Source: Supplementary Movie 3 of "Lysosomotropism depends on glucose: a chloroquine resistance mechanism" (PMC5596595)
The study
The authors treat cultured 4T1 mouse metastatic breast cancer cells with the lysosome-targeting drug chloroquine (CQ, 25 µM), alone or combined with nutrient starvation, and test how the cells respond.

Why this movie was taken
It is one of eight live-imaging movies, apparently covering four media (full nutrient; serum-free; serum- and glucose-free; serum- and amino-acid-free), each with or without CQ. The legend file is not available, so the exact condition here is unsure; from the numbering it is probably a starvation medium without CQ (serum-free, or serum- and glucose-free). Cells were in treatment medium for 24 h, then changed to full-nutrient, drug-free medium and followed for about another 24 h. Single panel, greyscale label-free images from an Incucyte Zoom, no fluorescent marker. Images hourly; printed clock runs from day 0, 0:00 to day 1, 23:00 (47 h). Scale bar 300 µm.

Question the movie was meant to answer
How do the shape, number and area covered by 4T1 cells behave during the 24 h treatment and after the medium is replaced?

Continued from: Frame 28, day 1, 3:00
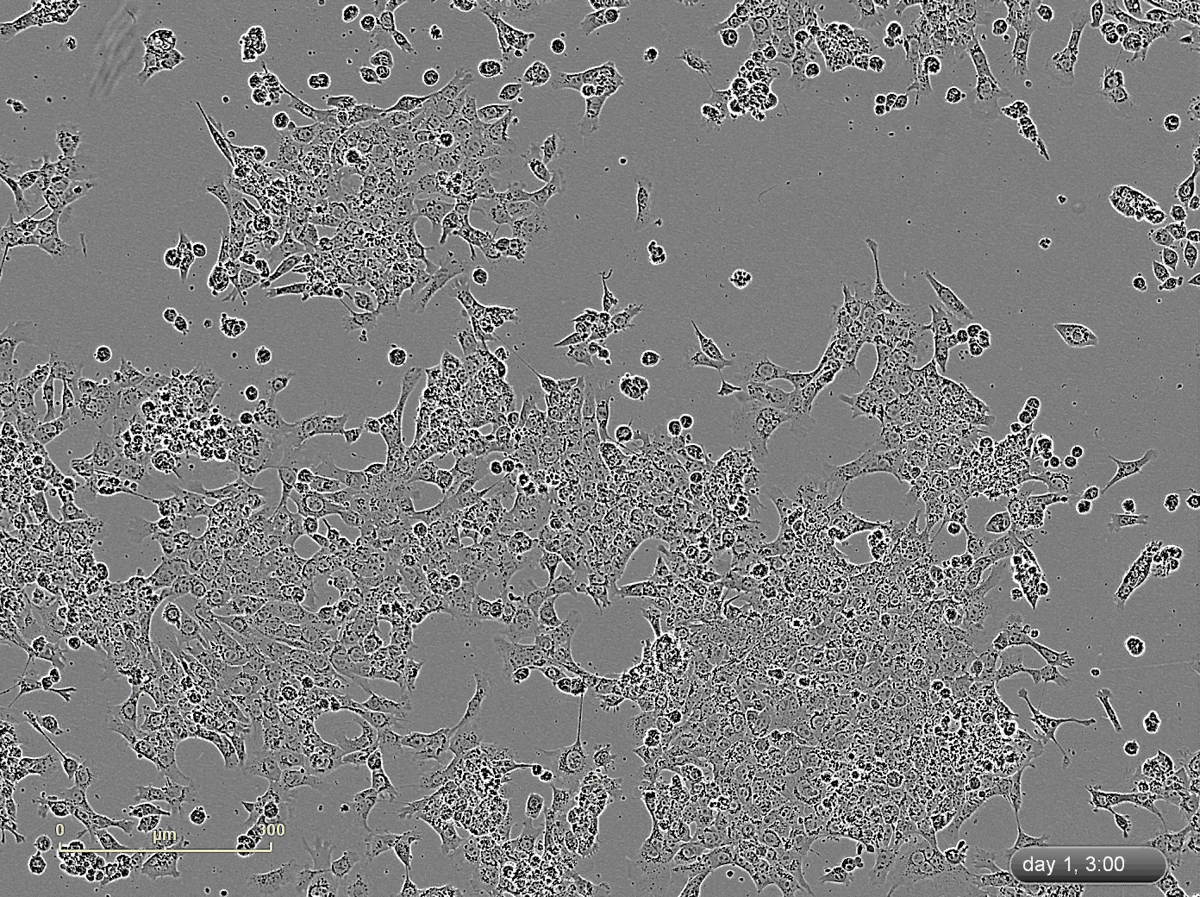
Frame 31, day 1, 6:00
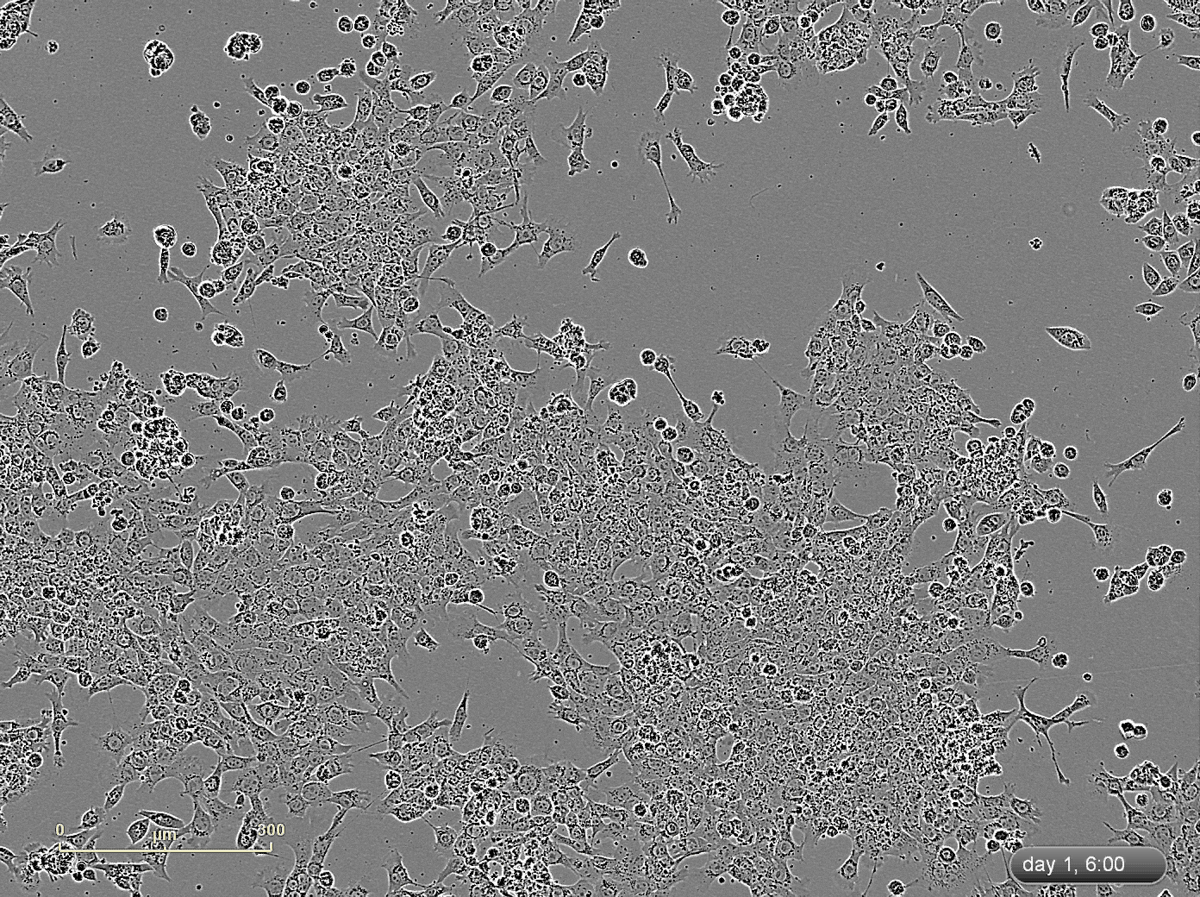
The 4T1 cells move from patchwork remodelling to clear net spreading, gaining about four percentage points of cover in three hours, with protrusion now winning over contraction in most places. The tether to the bottom island is gone by 4:00, but that island meets the right-hand sheet alongside it, and by 6:00 the two are broadly continuous. Flat cells with visible nuclei cross and largely fill the bay between the sheets, and the oval hole beside it shrinks to a slit. Another hole opens nearby at 5:00 and nearly closes within an hour.

The cluster freed above the central island sends out an arm and rejoins it, confirming that it had stayed viable; the upper island also reaches the central sheet. At the upper island's right side, elongated cells move singly into bare substrate. The hole under the column persists.

Such rapid gains must come mostly from flattening and migration, perhaps helped by fresh medium, with serum factors acting through PI3K and Rac. The pace matches the first 12 hours of treatment rather than exceeding it, so recovery from handling would be enough, and faster division is not shown.

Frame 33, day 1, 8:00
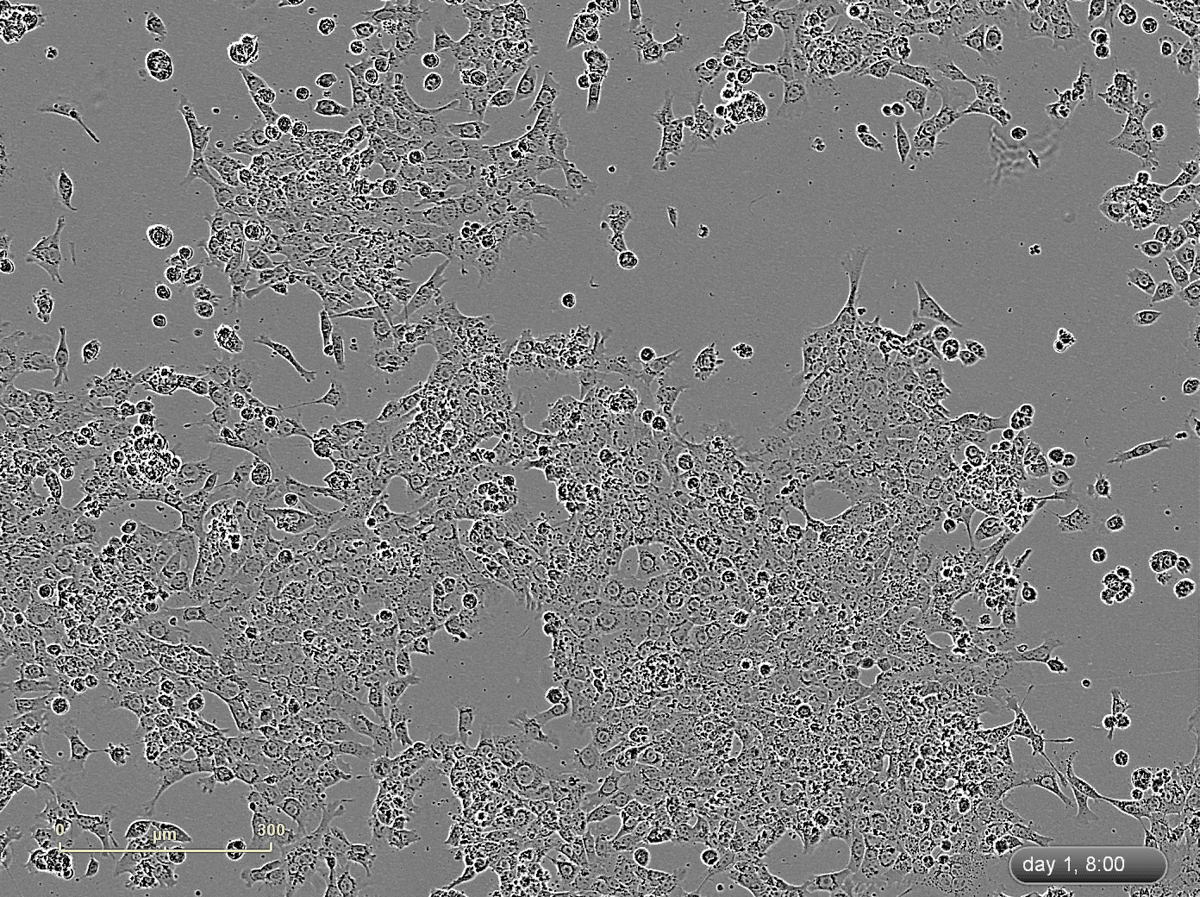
The 4T1 cells keep consolidating their sheet, but tension still shapes its free edges. Flat cells fill the notch left of the right-hand column, broadening its base. The persistent hole beneath first rounds up at 7:00, as a contractile margin would, then shrinks by 8:00 as thin, flat cells advance into it. The arm rejoined at 6:00 becomes a thicker shelf, and the rounded clump beside it merges with the central sheet.

The large bay between the left and right sheets goes the other way: fan-like cells on its right side withdraw, leaving a steeper, smoother edge and opening its upper end. Protrusion therefore dominates only locally. Beyond the sheet's right edge, long cells reach toward the lower-right island and appear to contact it.

This looks like continued migration and spreading, probably helped by adequate nutrients and serum. Many rounded cells persist; neither widespread death nor a clear proliferative surge appears.

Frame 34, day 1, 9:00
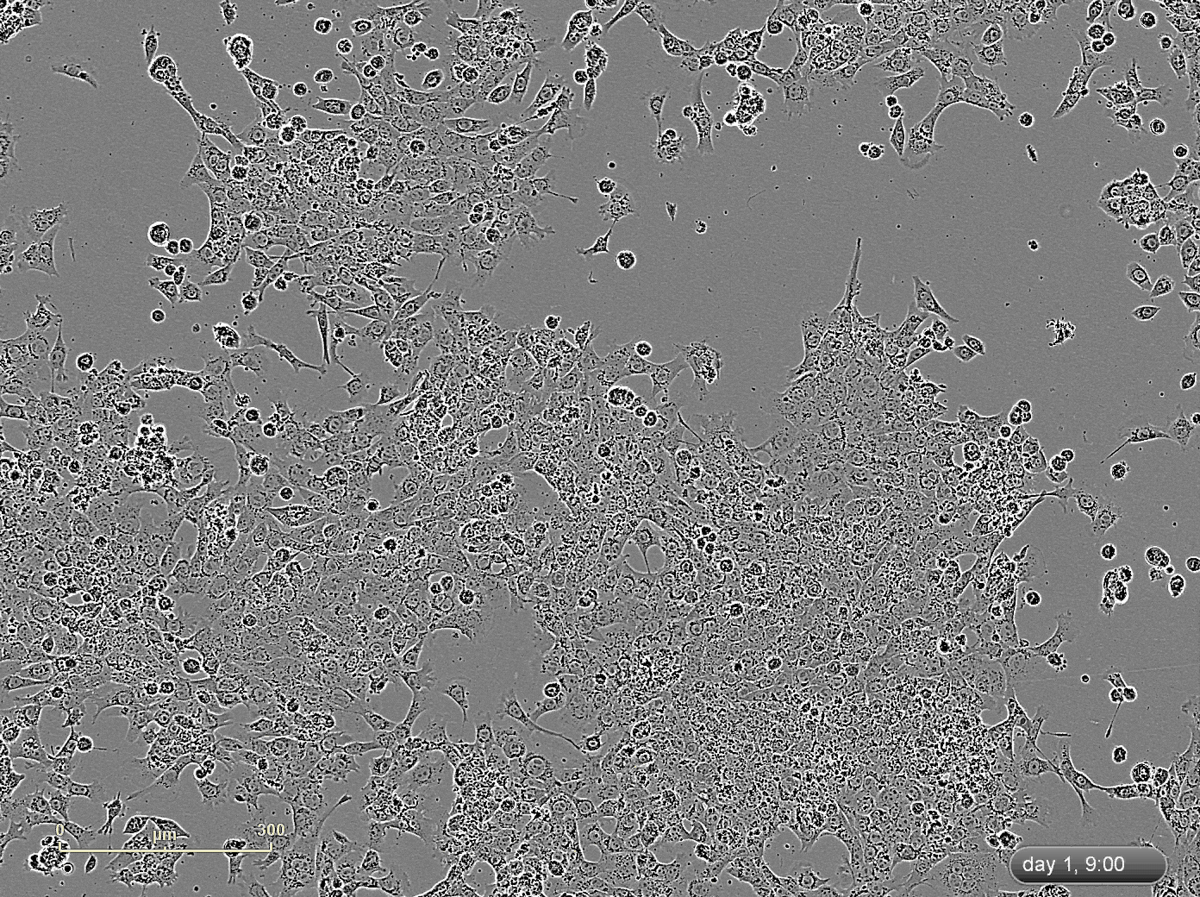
The 4T1 cells swing back toward closure, with protrusion now beating tension at several edges within one hour, the largest hourly gain since the medium change settled (about three percentage points). The persistent hole beneath the right-hand column, ringed and shrinking at 8:00, is covered by flat cells. In the left sheet several small gaps fill or narrow, and the cleft under the central shelf closes. The left margin of the large bay puts out a broad, flat fringe, while spindly cells sit in the bay, one trailing a long tail, so the withdrawal there looks less like lasting retreat.

Isolated cells are also rejoining. Elongated cells link a rounded cluster to the upper island's left side, and a clump beside the central shelf flattens and attaches, again showing that many rounded cells were viable.

Tension still opens small pockets, such as one around a star-shaped cell in the right-hand sheet. Coverage this fast must come mainly from spreading and migration, probably Rac-driven lamellipodia. It fits replete medium, but does not show faster division or recovery from treatment.

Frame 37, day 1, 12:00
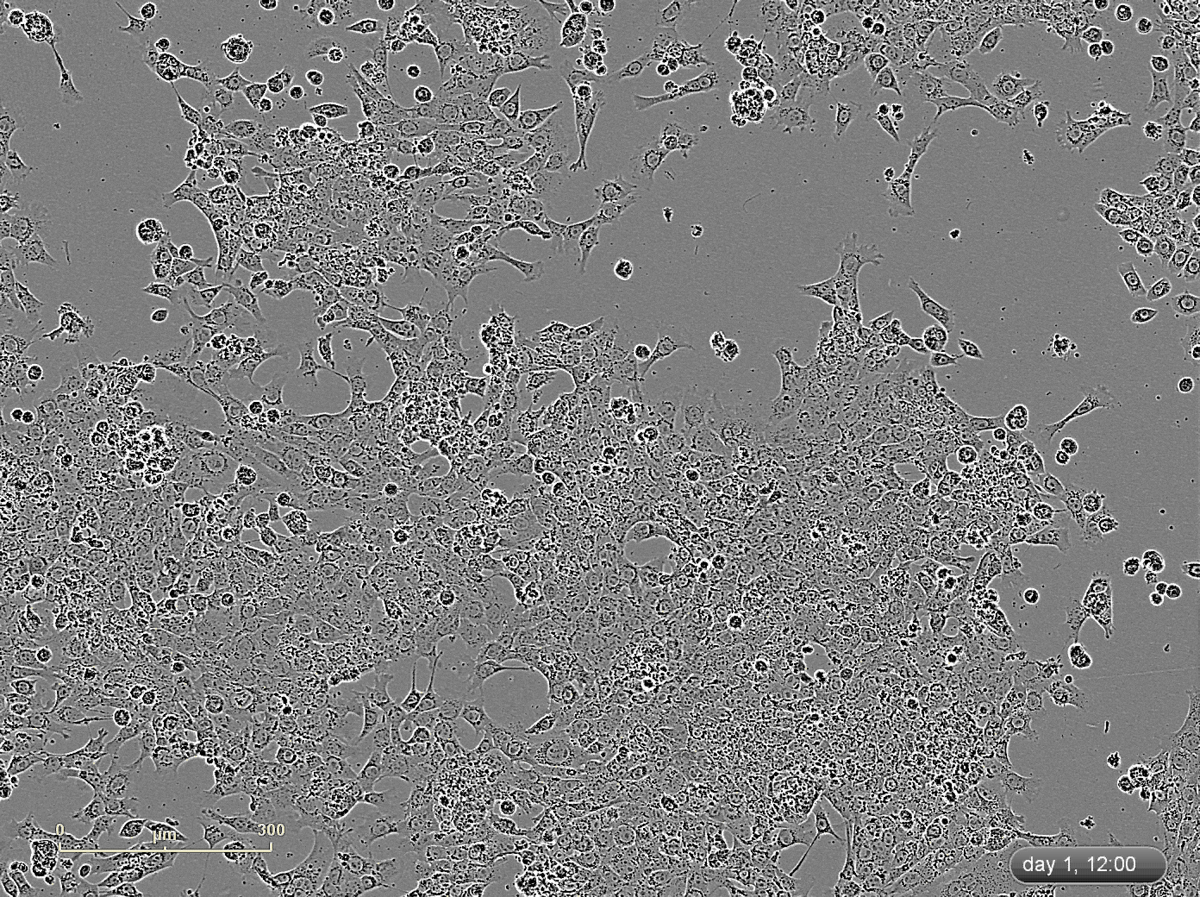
The 4T1 cells keep closing gaps between islands, and bare substrate inside the culture now shrinks faster than new holes form. The large bay between the left and right sheets stays open at 10:00, then flat cells occupy most of it by 11:00, leaving a rounded, smooth-edged gap at 12:00; that speed again points to spreading and migration. The upper-left island joins the left sheet more broadly as very thin cells cover the ground between them, enclosing one hole. On the island's other side, a long process reaches spiky, isolated cells at 10:00, and they form a continuous arm by 12:00.

Adhesion remains reversible. The link toward the lower-right island has parted by 10:00. The clump beside the central shelf separates and rounds up, so its attachment at 9:00 was weak or transient. The pocket around the star-shaped cell persists.

The left sheet looks more crowded, consistent with division as well as migration, and no wave of death appears. Replete medium probably supports this, but accelerated growth is not demonstrated.

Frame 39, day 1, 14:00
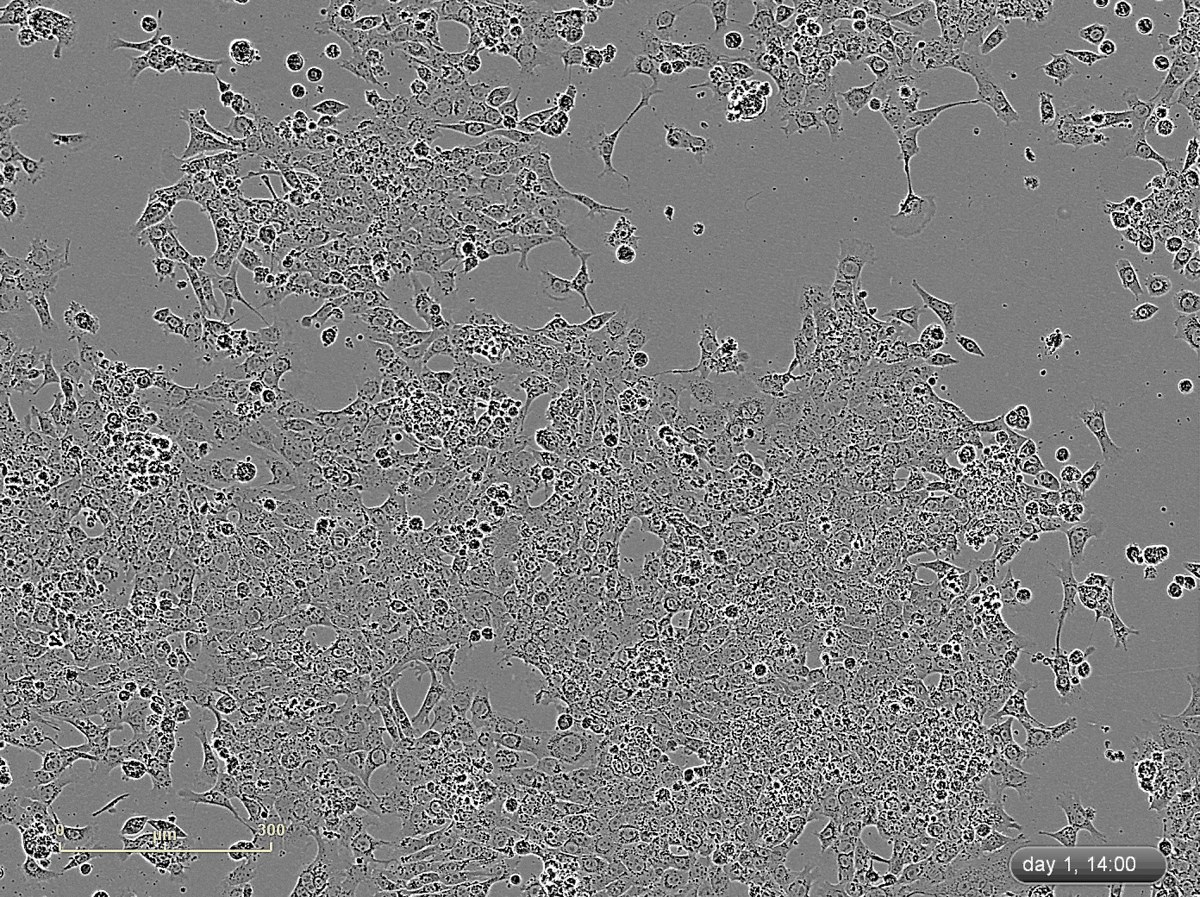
The 4T1 cells keep joining islands, with protrusion winning across most of the sheet. The bright column beside the central shelf flattens into it, and the upper island now meets that shelf along a wider contact. The rounded gap low in the sheet first pulls taut at 13:00, separated from its neighbour by a thin bridge; by 14:00 that bridge has parted, yet flat cells with ragged fronts advance into the remaining gap and much of its neighbour fills. Small holes that open in the left sheet at 13:00 have largely closed an hour later, too fast for division to be the main cause.

A rounded clump left of the right-hand column spreads spiky processes and reaches the sheet, so it too was viable. Above the column, a cell extends a broad fan while a thin tail tethers it to the upper-right island, a polarised migrating form probably driven by Rac-dependent actin assembly and rear contraction.

The pocket around the star-shaped cell widens, then narrows, but stays open. This remains robust motility without clear evidence of faster proliferation.

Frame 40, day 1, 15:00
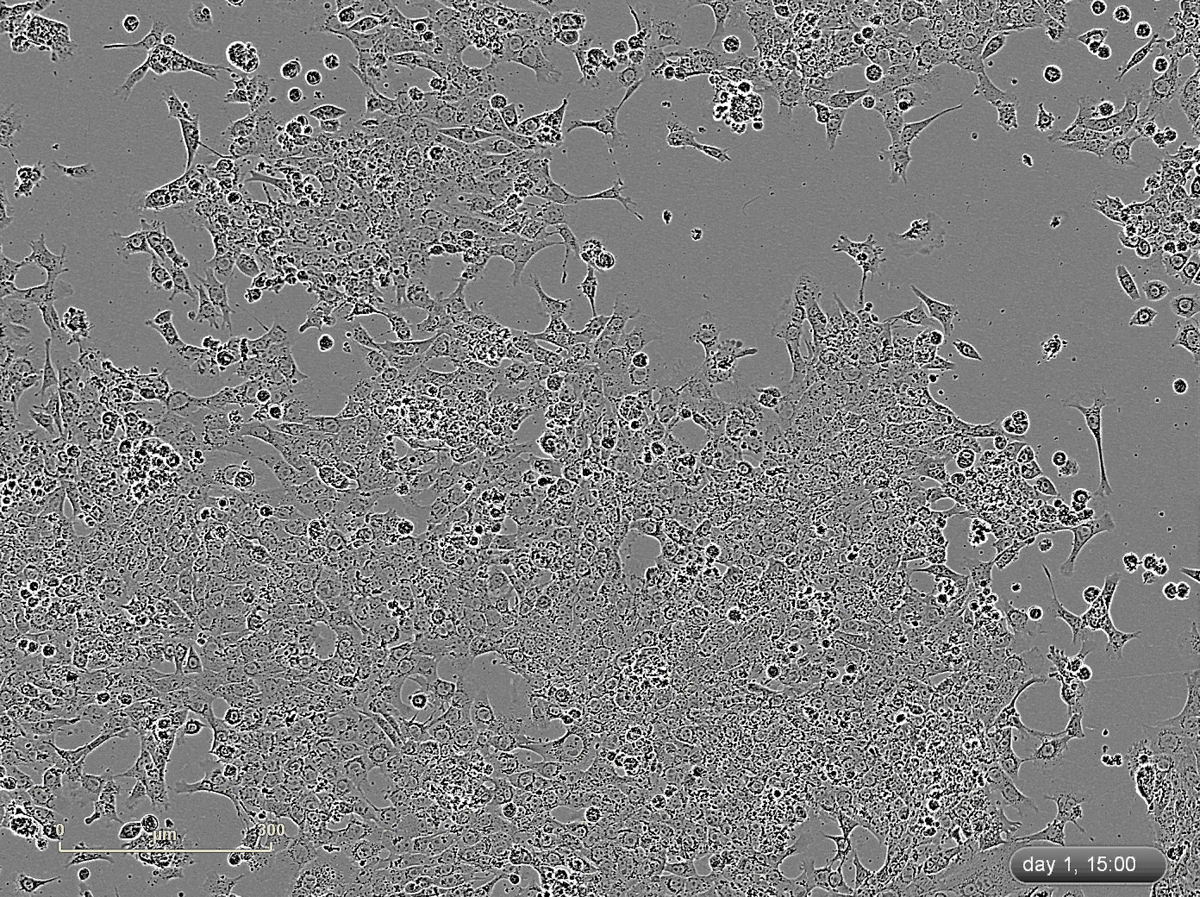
The 4T1 cells keep filling the sheet's interior, but at its free edges traction now separates cells as well as joining them. The fan-shaped cell above the column has lost the tail tethering it to the upper-right island and sits free. The island's arm has shortened, as expected if a stretched link failed and recoiled. A cell at the column's tip has become star-shaped and now hangs on by a thin process, probably an early step in the same kind of separation. The ring of cells around the upper-left island's hole has also parted, opening it to bare substrate.

Elsewhere cells build links. The lower gap shrinks to a small pocket holding one round cell, which could be mitotic or merely poorly attached. In the lower left, elongated cells bridge open ground. At the right edge, a flat cell and a nearby clump join into an arc around a new gap.

This is probably Rac-driven spreading competing with actomyosin pull. There is no wave of death, and cover has changed too little to reveal faster proliferation.

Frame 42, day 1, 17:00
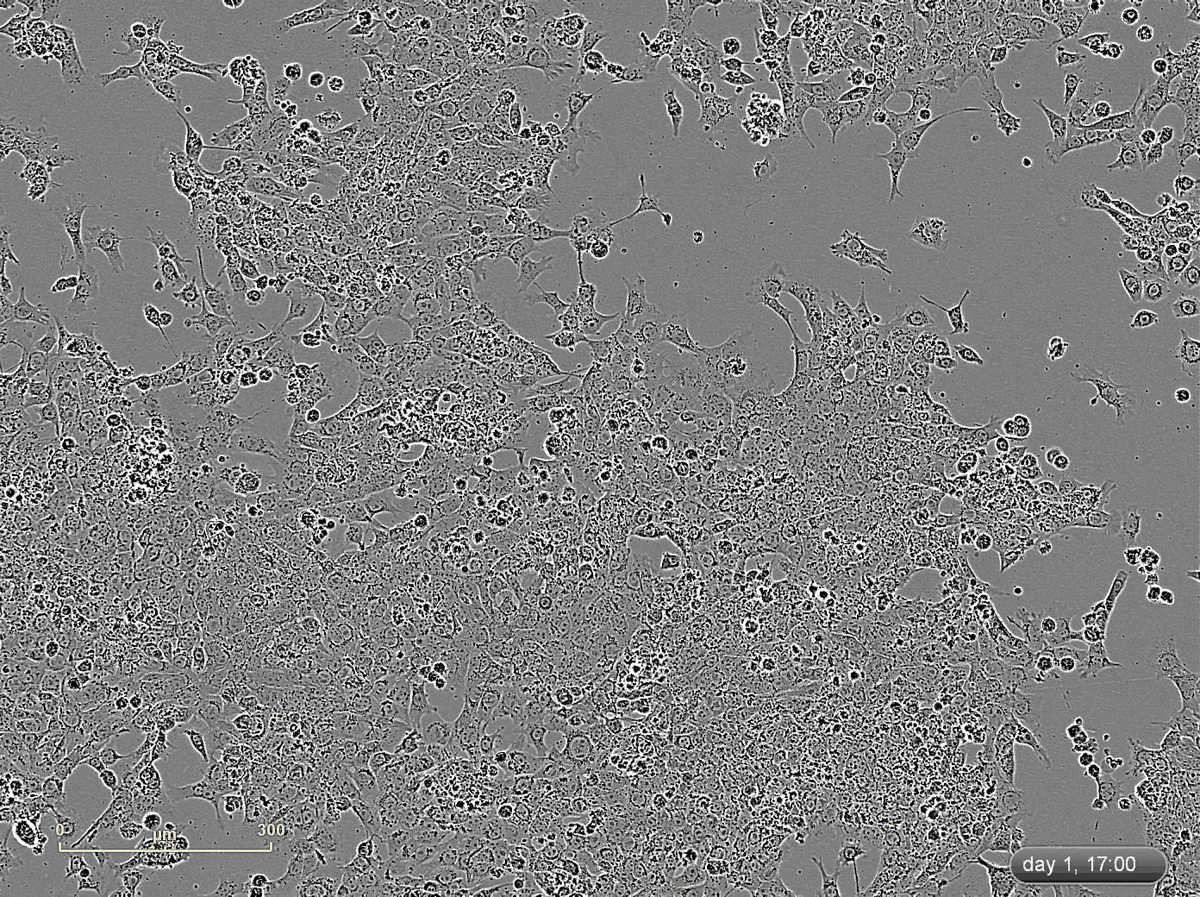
The 4T1 cells keep closing the sheet from within while their weakest outer links fail. Over two hours, cells advance from both sides of the open bay between the upper-left island and the left sheet, shrinking it to rounded, enclosed holes. The lower gap is largely covered. Spreading and migration best explain this speed.

The star-shaped cell at the column's tip is free by 16:00, supporting the earlier reading that its thin process was about to fail. The long-tailed cell near the right edge shortens into a spiky form, consistent with rear retraction, probably myosin-driven. At the upper island's right side, a cell separates by 16:00 and regains a thin contact by 17:00, so detachment is again reversible.

The arc at the sheet's lower right edge breaks, leaving a string of rounded cells; contraction, weak adhesion or stress could explain them. Nearby, the sheet stays dense, with no wave of death. Division probably contributes, but faster proliferation remains unproven.

